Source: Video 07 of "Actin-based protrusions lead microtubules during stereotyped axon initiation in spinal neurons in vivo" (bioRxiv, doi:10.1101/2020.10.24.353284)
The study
The authors label scattered cells in the spinal cord of living zebrafish embryos by mRNA injection, film newly born neurons by confocal time lapse from 16 hours post fertilisation, and ask what governs where and how the axon starts.

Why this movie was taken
It is part of a set following cytoskeletal markers in single neurons before, during and after axon initiation. One neuron carries a membrane marker (grey) and Kif5c560-YFP (yellow), a constitutively active kinesin-1 motor domain that travels on axonal microtubules and is used as an early axonal marker. No drug treatment or mutation is mentioned for this movie. Left panel: merge; right panel: Kif5c560 alone. Each frame is a transverse reconstruction from a confocal z-stack. The printed clock runs from -30 to 60 min; 0 is axon initiation as the authors define it. The file has 8 frames; the exact interval is not stated. Arrows are the authors' marks for the axon tip; arrowheads mark Kif5c560 signal. Scale bar 10 µm.

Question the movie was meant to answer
Where in the neuron is Kif5c560 before, during and after axon initiation, and does its distribution change?

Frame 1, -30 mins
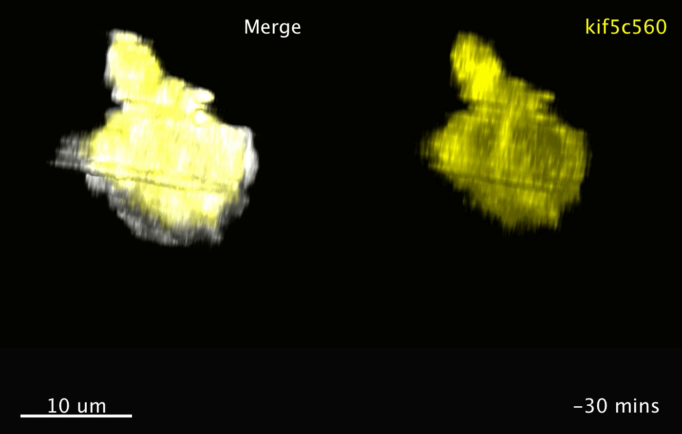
This is a newborn spinal neuron about to choose where its axon will emerge. In zebrafish spinal cord, such a cell first extends and withdraws two long protrusions along the basal surface, and the axon then arises ventrally and directly from the cell body, not from an existing protrusion (PMC6584357). Actin probably shapes the exploring edge, while microtubules must enter and stabilise the process that will elongate. Kif5c560 reports on those tracks: without its regulatory tail, this kinesin-1 motor walks toward microtubule plus ends, favours axonal microtubules, and in cultured neurons visits several neurites before settling in the future axon (PMC3087191). The movie asks whether it marks the axon site before outgrowth or only follows it.

Thirty minutes before initiation, the neuron has no axon. Kif5c560 fills most of the cell body and is strongest in the upper lobe, which may be a remaining process or an overlapping part of the cell. Dimmer patches in the soma probably include the nucleus. The thin side protrusion and the lower rim carry membrane marker but little Kif5c560, so these edges are probably actin-rich, with few stable microtubules. The motor is therefore not yet concentrated at any obvious axon tip. Its uneven brightness need not mean internal polarity: the membrane marker is also strong in the lobe, so thickness contributes, and a reconstruction seam separates lobe from soma.

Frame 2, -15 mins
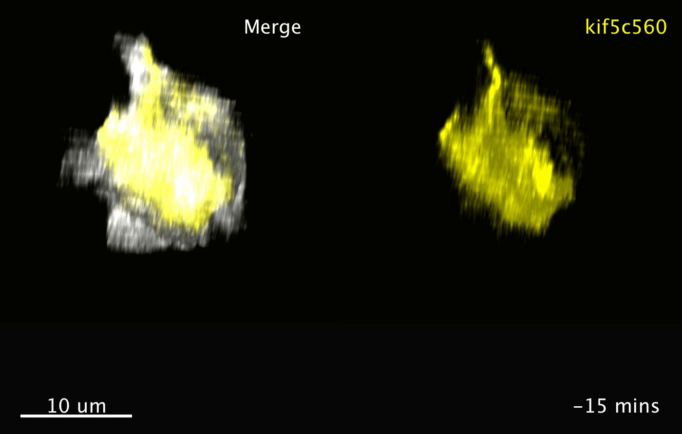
The neuron is reshaping its edges while Kif5c560 draws into a smaller part of the cell; no axon has formed, and the cell is still about 20 µm from top to bottom. Membrane-only protrusions have broadened at the side and along the lower margin, where a blunt foot now extends. Actin-driven spreading ahead of stable microtubules would explain these motor-poor edges, though actin is not labelled here.

Kif5c560 has largely left the flank opposite the side protrusion and now fills an oblique band through the soma, with one bright focus near that flank and a smaller one at the opposite shoulder. The upper lobe has narrowed to a thin process carrying a fine Kif5c560 strand, probably motors on a microtubule bundle, which favours the earlier reading of a real process. The motor may be sampling more than one site, but the foci do not prove it: the membrane marker is also strong at the brighter one, so thicker or overlapping cell there could explain it as well as clustered microtubule plus ends. That focus does not yet predict the axon site.

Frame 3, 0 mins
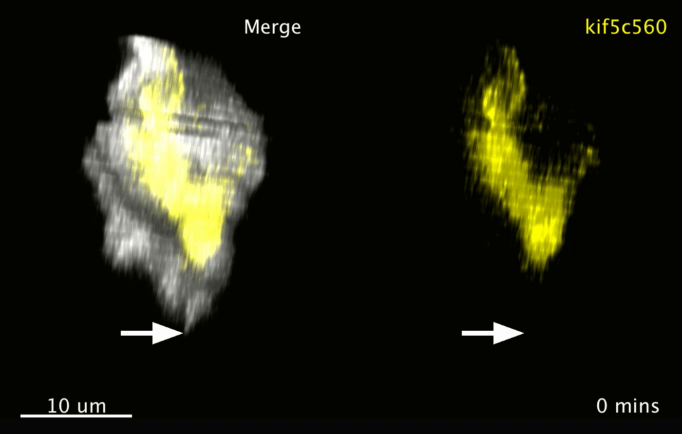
The neuron has started its axon, and Kif5c560 has moved toward the axon's base without entering its tip. The cell has lengthened from about 20 to 27 µm in 15 minutes, mostly through a tapered process from the lower margin, probably pointing ventrally, whose end the authors mark as the axon tip. Its whole outline has also grown by about 40%, with the thin upper process now part of a broad upper soma, so flattening or turning of the cell contributes to the change. Kif5c560 runs as a narrower band from the upper soma to a dense wedge above the new axon, stopping 5-6 µm short of the tip. The leading stretch carries only membrane marker, so membrane extension, probably actin-driven, appears to lead, with motor-bearing microtubules following.

The shoulder focus has gone, the flank that Kif5c560 had begun to leave keeps only scattered signal, and the blunt foot beside the axon remains motor-poor. Kif5c560 is therefore favouring one of two neighbouring protrusions, as expected if stable microtubules are being aligned toward it. The earlier bright focus lay above where this wedge now sits, so it may have been an early bias, but the axon tip is close to the middle of the lower margin and cell reshaping could have carried the signal there.

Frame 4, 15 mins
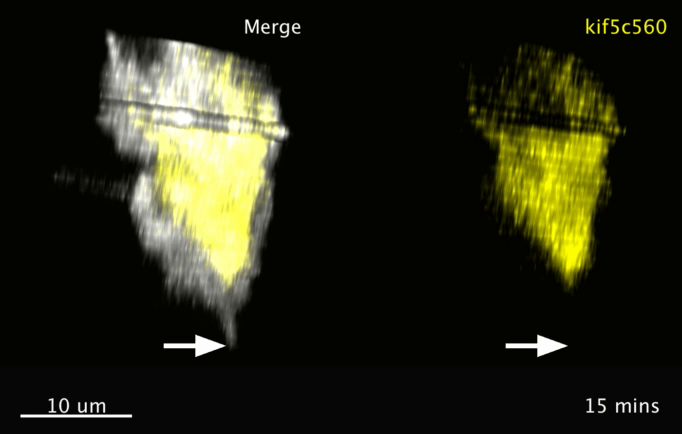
The neuron is consolidating around one outgrowth site, with Kif5c560 pointed at the new axon but still not in it. The axon's end has narrowed into a spike about 3-4 µm long and 1 µm wide, yet the cell has lengthened by only about 1-2 µm, much less than in the previous interval. In a companion neuron filmed with a membrane marker, the nascent axon likewise held for about 30 minutes before growth. The blunt foot no longer stands out and its margin now slopes into the axon base, so this competing protrusion has probably retracted or merged with it.

Kif5c560 has changed from an oblique band into a broad wedge tapering to the axon base, still about 5 µm short of the tip. The motor is not leaving the upper soma: signal there is about as strong in total as before, only more spread out, and the sharp step below it coincides with a reconstruction seam. Motor also refills the opposite flank, so the earlier narrowing was not a stable commitment; cell rotation could contribute. A faint, membrane-only filament at the side, probably a filopodium, shows that exploration continues elsewhere.

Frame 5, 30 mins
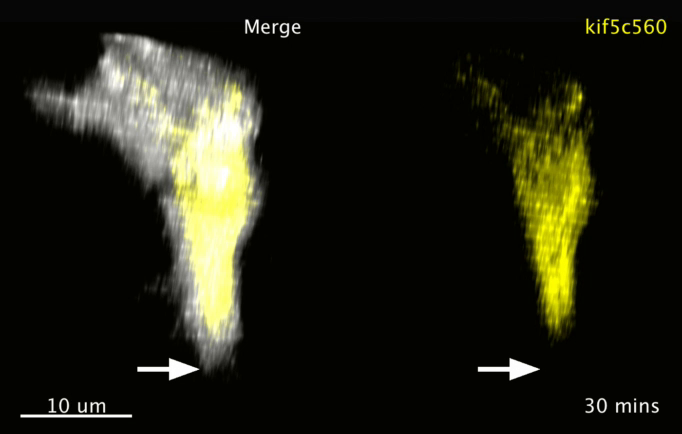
The neuron is turning a thin outgrowth into a true axon shaft as Kif5c560 enters it. The tip has advanced only about 2 µm relative to the top of the cell, but the motor front has moved about 4 µm, cutting its gap from the tip from about 5 to 3 µm. The slender process has become a blunt-ended one about 5-6 µm wide with strong Kif5c560 along its core, as expected if microtubules have pushed in and cytoplasm has followed. Microtubules themselves are not labelled, and cell rotation could exaggerate the change in width. The motor-free end and a short side filopodium are probably still actin-driven.

Kif5c560 has cleared from much of the upper soma and narrowed toward the axon, so the earlier refilling of the opposite flank was transient. A broad protrusion has grown from the upper side of the cell, yet it holds only membrane marker, with a sparse motor strand near its base. Growing a protrusion is therefore not enough to attract Kif5c560.

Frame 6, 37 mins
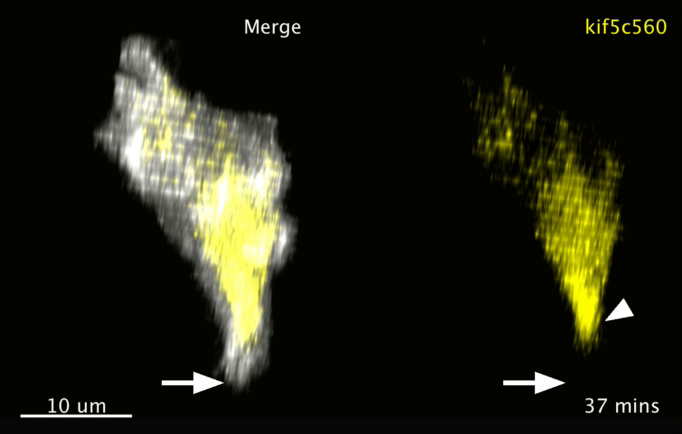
The neuron is turning its Kif5c560 distribution into a gradient that peaks in the distal axon, mainly because the soma dims. The signal now falls off toward the soma from its brightest stretch just behind the motor-free end, where the authors place an arrowhead. The outermost 10 µm still holds only about a fifth of the visible motor, as it did 7 minutes ago, so this is not yet a net build-up there. Motors packed into a tapering process would look brighter, while microtubule plus ends converging there could be starting to hold them. The motor-free end stays 3-4 µm long; tip and motor front each appear about 1-1.5 µm further out, too little to separate from reshaping of the soma.

The upper side protrusion has shortened by several micrometres, while a blunt lobe now projects above it and a small membrane-only bulge sits on the opposite flank. Scattered Kif5c560 is more widespread in this upper region, which tempers the earlier reading that it excluded motor: some probably enters but does not accumulate. The axon's side filopodium is gone.

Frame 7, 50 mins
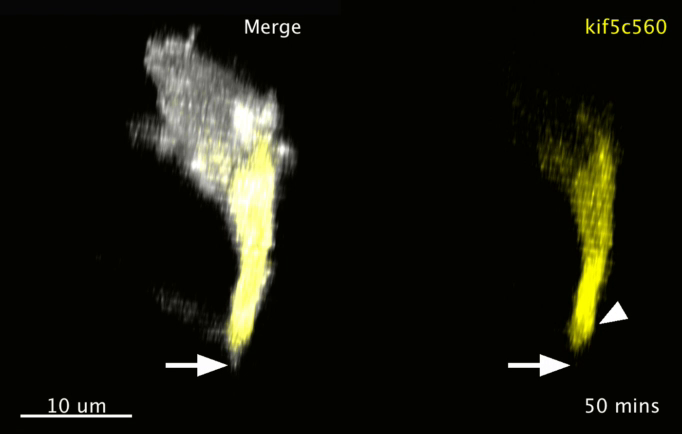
The neuron is separating axon from soma, and Kif5c560 is shifting distally without yet having left the axon base. The broad cone has been remodelled into a slender shaft about 2-3 µm wide along its outer 10 µm, while the cell stays about 31-32 µm from top to tip. The whole process has thinned to roughly half its former width, so the shaft was shaped by narrowing rather than by tip advance, as expected if microtubules are being bundled there. The soma looks smaller too, so cytoplasm has not visibly gathered in it, and rotation of the cell may contribute.

Kif5c560 has largely cleared from the upper soma, leaving a weak patch on one flank, while its bright zone now runs about 8 µm along the shaft. The outermost 10 µm holds about 40% of the visible motor, up from about a fifth, but roughly a third still lies in the axon base and lower soma. The motor-free end has shortened to about 1.5 µm; whether the membrane tip drew back or the motor advanced cannot be separated. Just behind the tip, a faint membrane-only filopodium about 7 µm long reaches sideways, probably actin-based exploration by an early growth cone. The upper protrusions persist nearly without motor, so Kif5c560 accumulation remains selective for the axon.

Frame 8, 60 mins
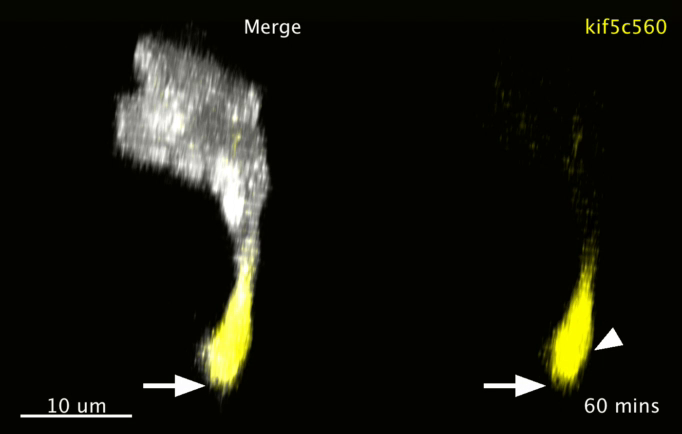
The neuron has polarised its motor distribution: Kif5c560 has emptied from the soma and axon base and piled up in the distal axon. The outermost 10 µm now holds about 90% of the visible motor, against 40% ten minutes ago, and only a fine strand and scattered specks remain above the thin proximal shaft. Truncated kinesin-1 moves microtubules at about 0.87 µm per second in vitro (PMC3411631), so 10 minutes is ample for this sweep if most microtubule plus ends face the tip, though microtubule polarity is not shown. Distal signal rose while the rest fell, which fits transport, but the tip is saturated, so loss or bleaching in the soma cannot be excluded as a contributor.

The cell is only 1-2 µm longer, yet the motor front has almost reached the tip, nearly closing the motor-free gap. The distal axon has swollen to about 4 µm wide, probably an early growth cone filling with cytoplasm, and the long side filopodium is gone. The soma's broad lobes remain almost motor-free. In this cell, Kif5c560 moved toward the axon base around initiation but accumulated at the tip only afterwards, so it reports axon maturation better than it predicts the site.

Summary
The neuron made its axon in two overlapping steps: membrane extended first, then Kif5c560 was redirected into the process. At -30 min Kif5c560 filled most of the soma, including an upper lobe, while the edge protrusions were largely motor-free. By -15 min it had drawn into an oblique band with local foci. At 0 min a tapered process emerged from the lower margin, with Kif5c560 stopping 5-6 µm short of its tip. The motor spread back across the soma at 15 min, then entered the thickening axon by 30 min and was brightest behind the tip at 37 min, chiefly because the soma dimmed. By 50 min the process had thinned into a shaft holding much of the motor, and by 60 min about 90% of the visible motor lay in the last 10 µm, in a swollen distal axon.

Kif5c560 walks toward microtubule plus ends, so this probably reflects stable tracks gradually aligning toward the tip, following an actin-driven edge. Neither microtubules nor actin were labelled in this cell. Companion movies of other neurons fit the order: F-actin sits on the ventral side before initiation, and EB3-marked plus ends mostly stop short of the nascent axon's tip at 0 and 30 min but reach it at 60 min.

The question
Yes, the distribution changes: Kif5c560 goes from the whole soma (-30), to a band reaching toward the axon base (0), into the axon (30), to a gradient peaking behind its tip (37), and to near-exclusive distal accumulation (60). The movie answers this clearly for localisation in this one cell. It answers only partly whether Kif5c560 predicts the axon site. A focus at -15 min above where the wedge later sat and the wedge at 0 hint at early bias, but cell thickness, reshaping or rotation could explain them, and signal spread again at 15 min. Net distal build-up is evident only at 50-60 min. This differs from zebrafish retinal ganglion cells, where Kif5c560 gathers at the tip of the basal process before the axon extends (PMC3087191). Projection, saturation and coarse sampling limit the timing.

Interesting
1. The axon became distinct largely by narrowing. After 0 min the cell lengthened only about 5-6 µm, while a thin process about 15 µm long was carved out between tip and soma. Soma retraction or microtubule bundling could do this. Moderately sure, since the cell may turn and the frames were repositioned individually. Test: track tip and soma against neighbouring cells, and inhibit myosin II locally.

2. The motor-free tip zone shrank from 5-6 µm to almost nothing by 60 min, which may mark microtubule invasion of the growth cone. Fairly sure of the gap, less of its cause. Test: image EB3 comets and Kif5c560 in the same cell, and perturb microtubule dynamics locally.

3. The upper part of the cell carried a Kif5c560 strand at -15 and 0 min, then lost most of it by 30-50 min, while later upper protrusions accumulated little motor. Microtubule tracks may have been removed or reoriented. Tentative, as projection could merge different structures. Test: follow EB3 comet direction in three dimensions, with a cytoplasmic volume marker.

